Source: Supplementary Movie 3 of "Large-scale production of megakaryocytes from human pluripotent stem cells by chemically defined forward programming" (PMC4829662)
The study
The authors force human pluripotent stem cells to express three transcription factors (GATA1, FLI1, TAL1), aiming to make megakaryocytes, the cells that release platelets. They then test platelets from these cultures in several function assays.

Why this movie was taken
It is a representative run of the in vitro flow assay of platelet function. Glass locally coated with spots of Horm collagen sits in a flow chamber on an EVOS (AMG) microscope, and citrated human blood is perfused at an arterial shear rate (1,600 per second; 3 min in the Methods). In the assay, Calcein-AM-labelled platelets (green) are added to normal or platelet-depleted blood; which blood and which added platelets were used here is not stated. Single panel, grey transmitted light, so no fluorescent label is seen; the toolbar reads 60x objective. Played at 10 times normal speed; no clock or scale bar. The toolbar, its changing intensity values and the mouse pointer belong to the software. Flow direction is not stated.

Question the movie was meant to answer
What, if anything, changes on the collagen-coated surface while blood flows over it, where and when?

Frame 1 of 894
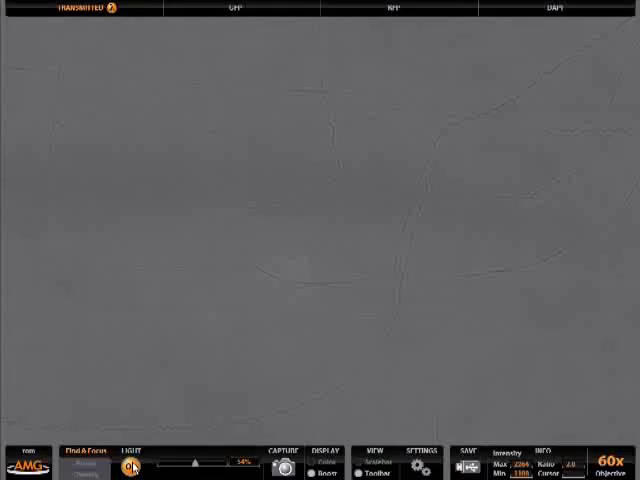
Collagen fibres lie bare on the glass, waiting for blood: the thin, branching and gently curved lines are most likely Horm collagen, a fibrillar, mainly type I preparation that stands in for the matrix exposed when a vessel wall is torn. I see no attached platelets or aggregates along them, and no red cells crowding the space between, so the chamber probably still holds clear fluid, with blood yet to arrive. One still cannot show whether that fluid is moving.

From other work, at arterial shear plasma von Willebrand factor binds collagen, unfolds, and catches fast-moving platelets through GPIb. This tether is brief, slowing platelets enough for GPVI and integrin α2β1 to engage collagen. GPVI signalling then raises calcium, releases ADP and thromboxane, and activates integrin αIIbβ3, which links platelets to one another through fibrinogen and von Willebrand factor. Red cells help by pushing platelets toward the wall. Citrate chelates calcium, restraining thrombin generation and fibrin formation, so any build-up should depend mainly on platelet adhesion and aggregation.

The experiment therefore asks whether platelets capture and accumulate on these fibres under flow. Without the Calcein signal, transmitted light cannot separate added platelets from any of the donor's own.

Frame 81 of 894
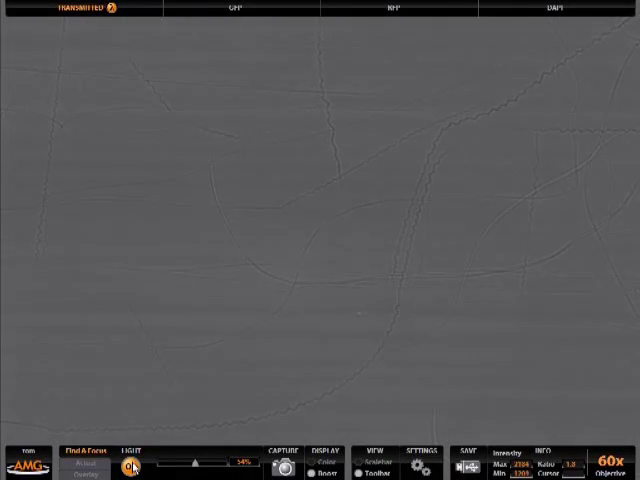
Blood has probably just begun to enter the chamber. Through most of the interval the collagen stays bare and still, then by the latest frame the field darkens slightly, fine horizontal streaks cross it, and the faintest fibres lose contrast. Red cells would do this: they absorb and scatter light, and at 1,600 per second they move too fast to be resolved, smearing into lines along the flow. If so, flow runs along the horizontal axis, though its sense cannot be read. A lamp or camera change could also dim the field, so continued streaking is needed to confirm this.

The collagen mesh is denser than my first note implied, but the extra fibres emerge in place as the recording sharpens, probably through video compression, rather than by assembly. The main fibres keep their positions, so they are firmly attached to the glass. I see no convincing platelet adhesion along them; any initial tethering is still too sparse or brief to see.

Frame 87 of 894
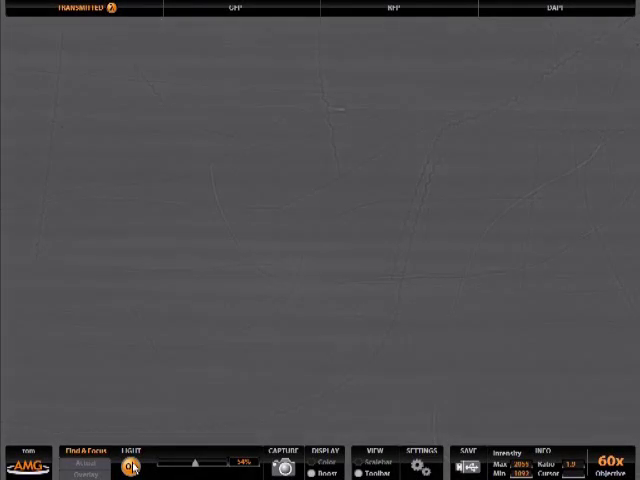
Blood now fills more of the channel, and the absorbing, scattering red cells mask the collagen. The field keeps darkening and banding along the horizontal axis while the displayed lamp setting stays the same, which strengthens the case for blood entry and makes a lamp adjustment less likely. The fibres fade in place, the faintest almost vanishing, without bending or detaching, so this is lost contrast rather than collagen being stripped away.

Beside the upper, near-vertical fibre, a small elongated body appears and remains until the latest frame, shifted slightly leftward. At this shear, a cell carried freely even a micrometre from the wall should travel about 1.6 mm per second and smear or vanish between frames, so this body is probably held back at the surface. It could be a first platelet translocating on GPIb–von Willebrand factor bonds, but a slowed red cell or debris is possible. If it is the same body throughout, its drift hints at leftward flow. There is no stable adhesion or aggregate yet.

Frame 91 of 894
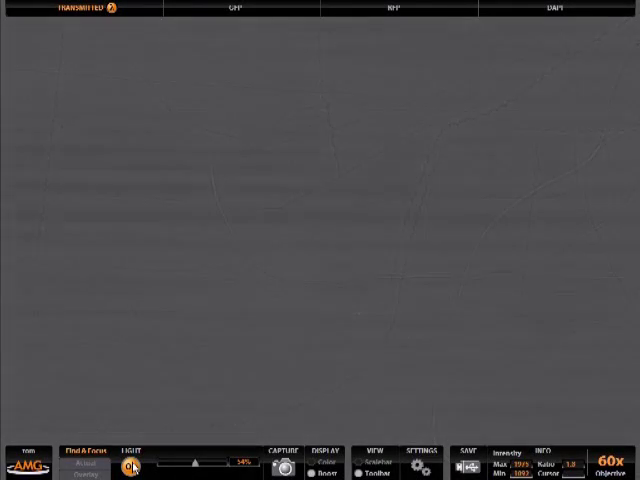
Red cells are probably still streaming in and becoming more concentrated above the collagen. The field darkens a little further, and broader dark bands lie along the horizontal axis, strongest across the left and centre of the view. Such uneven bands would fit blood mixing with the clear fluid it displaces. The collagen keeps its position while its thinner branches fade, so it remains anchored beneath the absorbing cells.

The small body beside the upper, near-vertical fibre keeps moving: at frame 89 it lies farther left, across that fibre, and by frame 91 it is barely traceable there. Whatever it was, it did not arrest firmly on the collagen it met. Its stepwise leftward travel, far slower than free flow at this shear, fits a platelet held only by GPIb–von Willebrand factor bonds that let go before GPVI and the integrins secured it, though a slowed red cell fits as well. The repeated shift in one direction modestly supports right-to-left flow. No lasting adhesion or aggregate is visible yet.

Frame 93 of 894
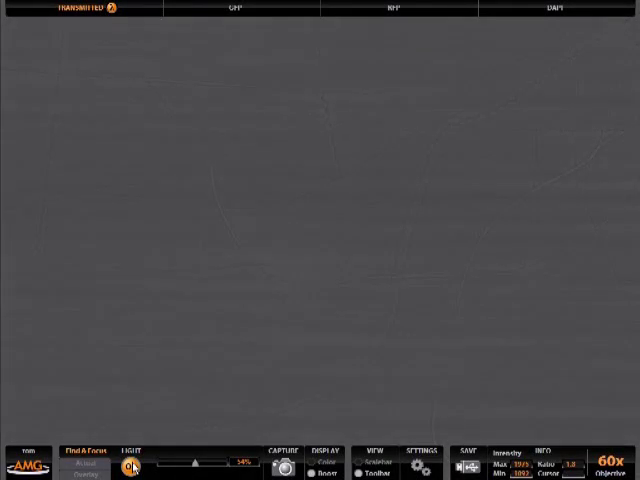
Blood is probably replacing the last of the clear fluid, so the red cells now veil the collagen more evenly. The field is slightly darker, and the strong bands have given way to weaker streaks spread across the view. This fits the incoming blood becoming better mixed, although the change is small and compression could soften the bands too. Thin branches of the collagen lose more contrast while the stouter fibres hold their positions, so the matrix still resists the flow.

The collagen shows no convincing platelet capture. A tiny bright speck near the central fibres fades from view, but it had sat at that exact spot since well before blood arrived, so it is a particle fixed to the glass that the blood now veils, not a platelet letting go. That does not mean platelets are failing to bind: individual platelets, only 2–3 µm across, could tether to von Willebrand factor yet be lost beneath the moving red cells. Firm adhesion should instead appear as bodies that persist and grow along the fibres.

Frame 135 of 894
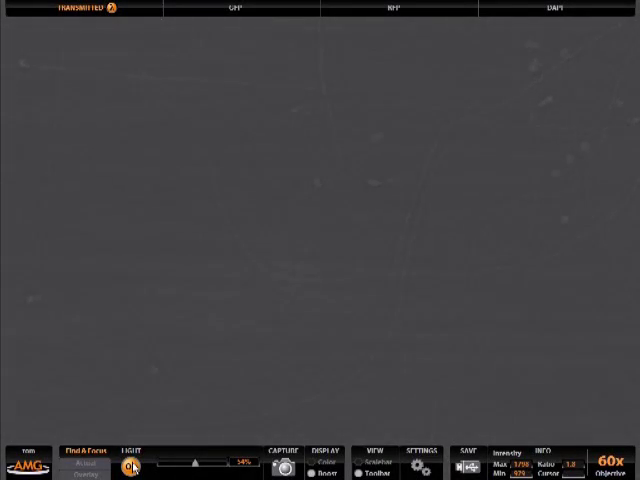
Platelets have probably begun to stick to the collagen. An elongated body settles on the curved fibre at the right and stays near there while the rest of the surface looks bare; then several small bodies become visible almost together, most toward the upper right, and three now line up along the course of that same fibre. Several, including those at the upper left and near the centre, hold position over successive views, as expected once GPVI and the integrins reinforce the GPIb–von Willebrand factor tether. Others are lost, so capture is still partly reversible. The bodies remain separate, indicating scattered adhesion rather than aggregation, although size and identity are hard to judge here.

The field darkens further at an unchanged lamp setting, fitting more red cells overhead. Yet the fibres reappear sharply before fading again, so I overcredited red cells: focus or compression also hides the collagen, and could make the bodies' onset look more sudden than it was.

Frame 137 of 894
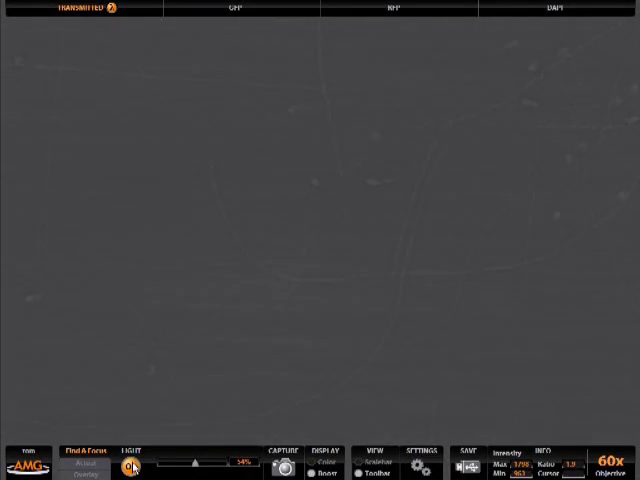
Platelets now show two kinds of hold on the surface. Most of the small bodies keep their place: they shift slightly leftward, but the collagen beside them shifts by about as much, so that part is the whole view drifting, not cells creeping. These bodies are probably gripped by GPVI and the integrins, or by many GPIb–von Willebrand factor bonds at once. A minority truly move. Two at the upper right travel about three body widths leftward, one near the right arm of the shallow fibre covers almost one width, and a few others creep a fraction of a width. That would fit platelets translocating on GPIb–von Willebrand factor bonds that break at one edge and re-form at the other. All the clear movers go the same way, which makes right-to-left flow likely.

Two further bodies become visible near the right edge, while one of the three lined up along the curved fibre is no longer seen there, so capture and loss continue. None has clearly clustered or grown. Collagen that reappears in place probably reflects compression, not assembly.

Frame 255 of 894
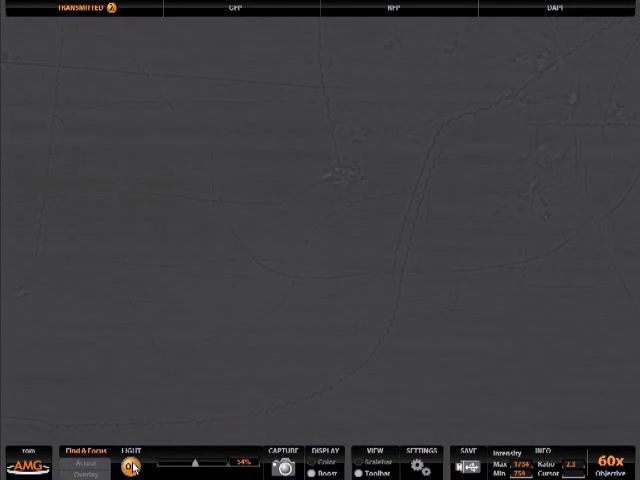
Platelets have probably moved from scattered adhesion to early aggregation on the collagen. The clearest sign is a granular cluster at the lower end of the upper, near-vertical fibre. The elongated body held just to its right creeps slowly toward that end; from about frame 173 others arrive beside it, some slip away again, and by about frame 229 the group is compact. So the cluster combines a crept platelet with fresh recruits. Other irregular patches build up among the fibres toward the right edge from about frame 200, and along the upper part of the long curved fibre from about frame 219. Grouping would be expected once GPVI signalling releases ADP and thromboxane, and activated αIIbβ3 links newly arriving platelets to those already held.

Build-up is local: patches are commonest at the right, probably the upstream side, while the lower left holds almost none beyond a single body held near the left edge. Patchy coating or platelet depletion downstream could explain that.

The collagen fibres turn from pale to dark near frame 147, with the held platelets changing in place from bright spots to faint dark rings, so focus has shifted; the fibres' serrated edges are therefore weak evidence for a lining of platelets. The clusters form after that shift, so focus does not explain their growth.

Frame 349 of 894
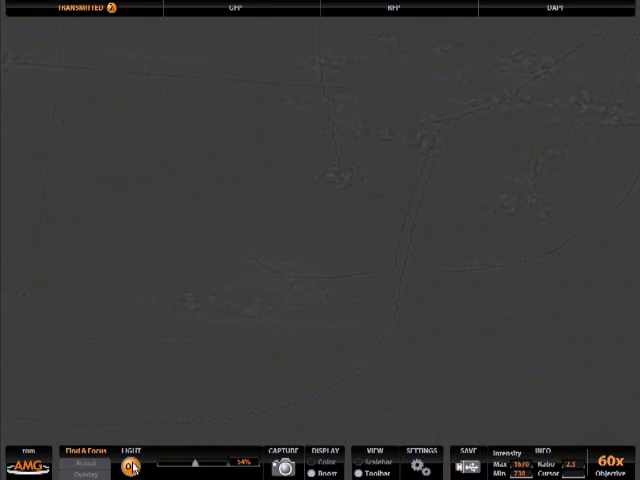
Platelets are now building several aggregates in parallel, mainly by recruiting new cells from the blood. Patches along the upper curved fibre and near the right edge widen progressively, a cluster forms at that fibre's bend, and others gather along the upper near-vertical fibre. They enlarge while the field dims and contrast falls, so sharper focus alone cannot explain the growth.

A new group below the shallow curved fibre shows the sequence best. Bodies first come and go there, then at about frame 295 one arrests and holds its place, and from about frame 311 neighbours appear beside it toward the right, the probable upstream side. That fits an anchored, activated platelet catching arrivals through αIIbβ3, with released ADP and thromboxane recruiting more. Thin collagen strands visible close by in the clear fluid run along the flow, so the matrix could also hold the newcomers. This growth weakens my suggestion that downstream depletion kept the lower left bare.

Growth is uneven: the earlier cluster at the near-vertical fibre's lower end barely expands, and long fibre stretches lack clear clusters, so local collagen or vWF density probably matters.

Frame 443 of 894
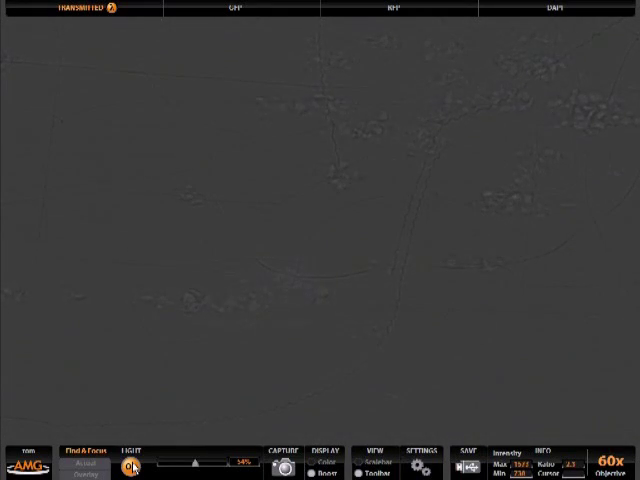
Platelet accumulation continues on two fronts: established aggregates enlarge, and new sites nucleate on stretches of thin collagen that were still bare. The aggregate near the right edge becomes a broad mass of distinguishable bodies, and platelets crossing the upper near-vertical fibre spread into a band along the flow axis. To the left, a body lodges by about frame 389 along thin strands running with the flow, seen since before blood arrived, and becomes a small cluster; a patch also forms on the right arm of the shallow curved fibre. Even faint strands therefore probably bind enough vWF to capture platelets.

The group below that fibre now also reaches leftward, probably downstream. My emphasis on upstream recruitment was therefore too narrow: slower flow behind an aggregate may let platelets settle there, although pieces carried from upstream could do the same.

The cluster at the near-vertical fibre's lower end gains nothing and becomes more compact. Loss of loosely held platelets or αIIbβ3-linked contraction could cause this, but focus is too soft to decide. The lowest stretch of the long curved fibre still lacks clusters, so collagen alone does not guarantee build-up.

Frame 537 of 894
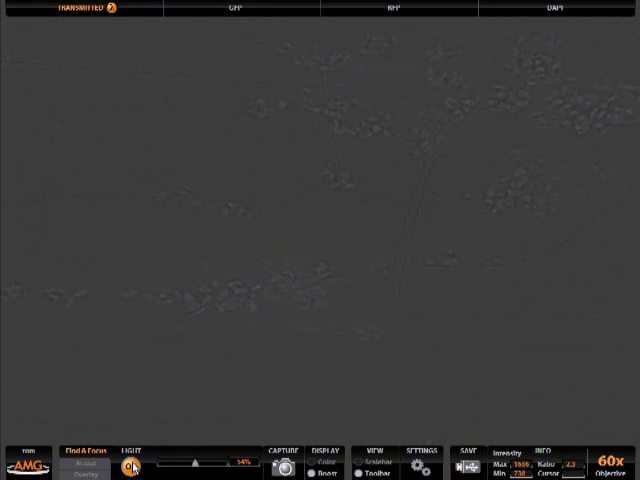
Platelet aggregates are now merging, so recruitment still outpaces loss at most sites. The group below the shallow curved fibre thickens steadily until it joins the platelets on that fibre's left end, forming a long band along the flow axis; farther left, in line with it, platelets near the view's edge roughly triple their area. Across the upper near-vertical fibre, the band links with the cluster to its right. The group below the right-edge mass also spreads across the flow, so αIIbβ3-linked growth is not confined to upstream or downstream edges.

Remodelling accompanies growth. The small cluster to the left stretches leftward and thins, while several bodies arrive together on its right from about frame 475 and persist as a second cluster. Both lie along the thin collagen already visible before blood arrived, so that matrix probably anchors them. The upper band's left tip becomes separated by a gap, and the right-arm patch breaks up with little net gain. Weak platelet–platelet bonds yielding to drag, or local contraction, could explain this.

The near-vertical fibre's lower cluster stays small without compacting further, weakening my contraction suggestion there. A faint patch persists beside the long fibre's lower part, though its lowest stretch remains bare.

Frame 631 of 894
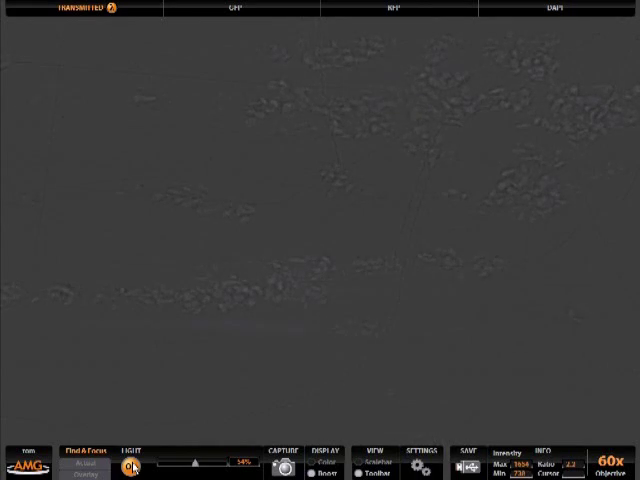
Platelet recruitment still outpaces loss, and most growth now thickens and joins existing aggregates. Along the upper part of the long curved fibre, separate patches fill in to form a nearly continuous column, and two groups crossing the top of the near-vertical fibre merge into one band. The detached left tip of the band below also gains platelets and largely closes its gap, so that separation was not lasting loss. Patches on the shallow fibre's right arm, which had gained little before, now roughly double in area. Founding has not stopped: at the upper left, bodies settle near a short oblique fibre from about frame 550 and a few persist.

Turnover continues. Bodies lodge to the right of the near-vertical fibre's lower cluster, hold their place briefly, then disappear, probably released before their integrins secured them. That cluster changes outline without clear net growth. The long lower band extends leftward while its lower right part thins, fitting downstream redistribution as well as new capture, though soft focus limits that comparison. The right-edge mass changes little in extent, perhaps because recruitment and loss are nearly balanced there.

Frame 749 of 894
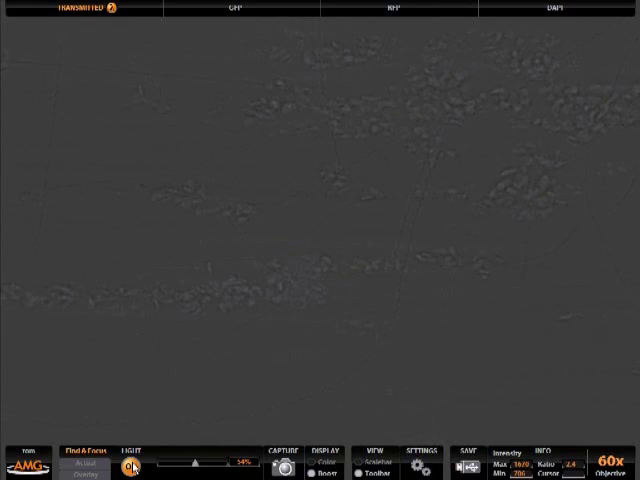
Platelets add a little more to the thrombi at the very start of this interval, then the view freezes at about frame 641, so whatever they did next is not recorded. In the last live frames a body slides leftward and lodges to the right of the near-vertical fibre's lower cluster, but it is seen there for only a few frames, too briefly to call firm adhesion where others had let go. A small upright body settles above the long lower band and stays a little longer. The aggregates along the upper curved fibre and in that band also still gain slightly, so recruitment had not stopped.

For the rest of the interval, the aggregates keep exactly the same outlines. Live thrombi in flowing blood should exchange individual platelets even when capture and loss balance, and stopped blood should show settling red cells; here every cell and the software's intensity readings stay fixed together. This is a held image, not a biological plateau. Texture and collagen that sharpen in place, including an apparent filling of the band's lower right part, probably reflect compression, not new platelets. The lowest stretch of the long curved fibre remains bare.

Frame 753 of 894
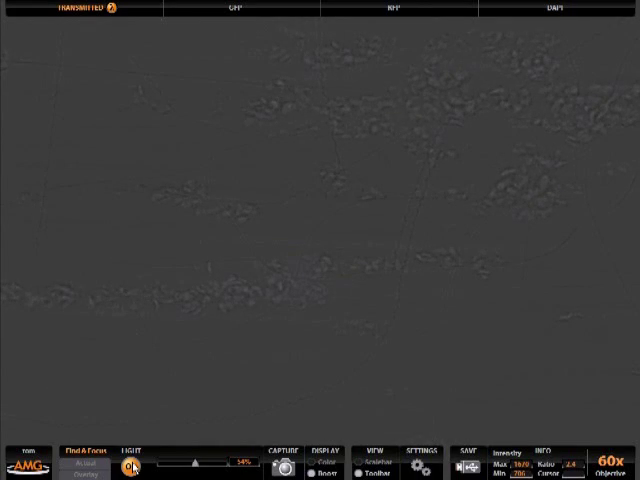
The platelet thrombi do not change over this very short interval, because the view is the same held image as before: no platelet arrives, lets go or creeps, even in the small cluster at the near-vertical fibre's lower end or the body lodged to its right. The intensity readings also remain constant. The stillness therefore says nothing about whether capture and loss had come into balance.

Thin collagen becomes clearer in place through compression, not assembly, which helps in reading where the platelets had settled. A faint strand shows beside the right-hand of the two small clusters to the left, in line with the thin collagen seen there before blood arrived, so that cluster is probably anchored on matrix and not on bare glass. The lowest stretch of the long curved fibre also stands out better and still carries no clear aggregate, so its bareness is probably real rather than platelets hidden by poor contrast.

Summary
Collagen on glass mimics torn vessel wall. From other work, von Willebrand factor (vWF) on collagen tethers platelets through GPIb, and GPVI and α2β1 secure and activate them (PMC6600290); αIIbβ3 then links them together (PMC8745329). Here the collagen starts bare (frame 1). From about frames 73–91 the field darkens and streaks, probably as red cells arrive. By frame 135 small bodies, most likely platelets, lodge near fibres; by frame 137 most hold their place while a minority move leftward past the collagen, fitting brief GPIb–vWF bonds and right-to-left flow. Clusters form at fixed sites by frame 255, and from frames 349 to 641 platelets enlarge them, found new ones and merge into bands, despite some losses. The view then freezes while platelets are still being added, so there is no evidence of a plateau. The main fibres remain anchored throughout. The movie has no clock; if it plays at about 30 frames per second, as its companion's clock implies for that movie, blood arrival to the freeze is roughly 190 s, close to the 3 min perfusion.

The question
Partly answered. Bodies that are very probably platelets adhere and build thrombi on the collagen-coated surface while blood flows. Frame 91 shows no lasting adhesion, frame 135 scattered bodies, frame 255 early clusters, frame 537 large merging aggregates and frame 641 the last live extent, still shown at frame 753. Build-up is greatest on the upper and right-hand fibres and in a long band below and along the shallow curved fibre; the lowest stretch of the long fibre stays nearly bare. Where and in what order are clear; exact onset is blurred by focus changes before about frame 150 and by compression. Without the Calcein signal or a comparison run, the movie cannot show whether added, stem-cell-derived platelets took part, or which receptors acted.

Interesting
First, the long fibre's lowest stretch stays nearly bare while its upper part is covered (frames 255–641), and so does most of the near-vertical fibre at the far left. Collagen there may bind less vWF or engage GPVI poorly, or receive fewer platelets downstream. I am fairly sure of the bareness, unsure of the cause. Label vWF and collagen before perfusion, then map platelet capture onto them.

Second, aggregates lengthen along the flow axis (frames 443–641), and those that seemed to lie on open surface sit on or close to thin collagen visible before blood arrived. Aggregates at frame 641 lie on average about half as far from a fibre as the same shapes placed elsewhere in the view. Flow-aligned strands may therefore guide the bands, with slower flow downstream and released ADP and thromboxane as other candidates. The match to collagen is fairly clear, its role a guess. Reverse the flow, block P2Y12 or thromboxane synthesis, and image collagen by second-harmonic generation.

Third, the near-vertical fibre's lower cluster forms early yet stays small while neighbours expand (frames 255–641). Weak activation, platelet loss or local shear could limit it. I am fairly sure of the pattern, since it holds after focus settled. Track labelled platelets with a calcium dye and an active-αIIbβ3 antibody.

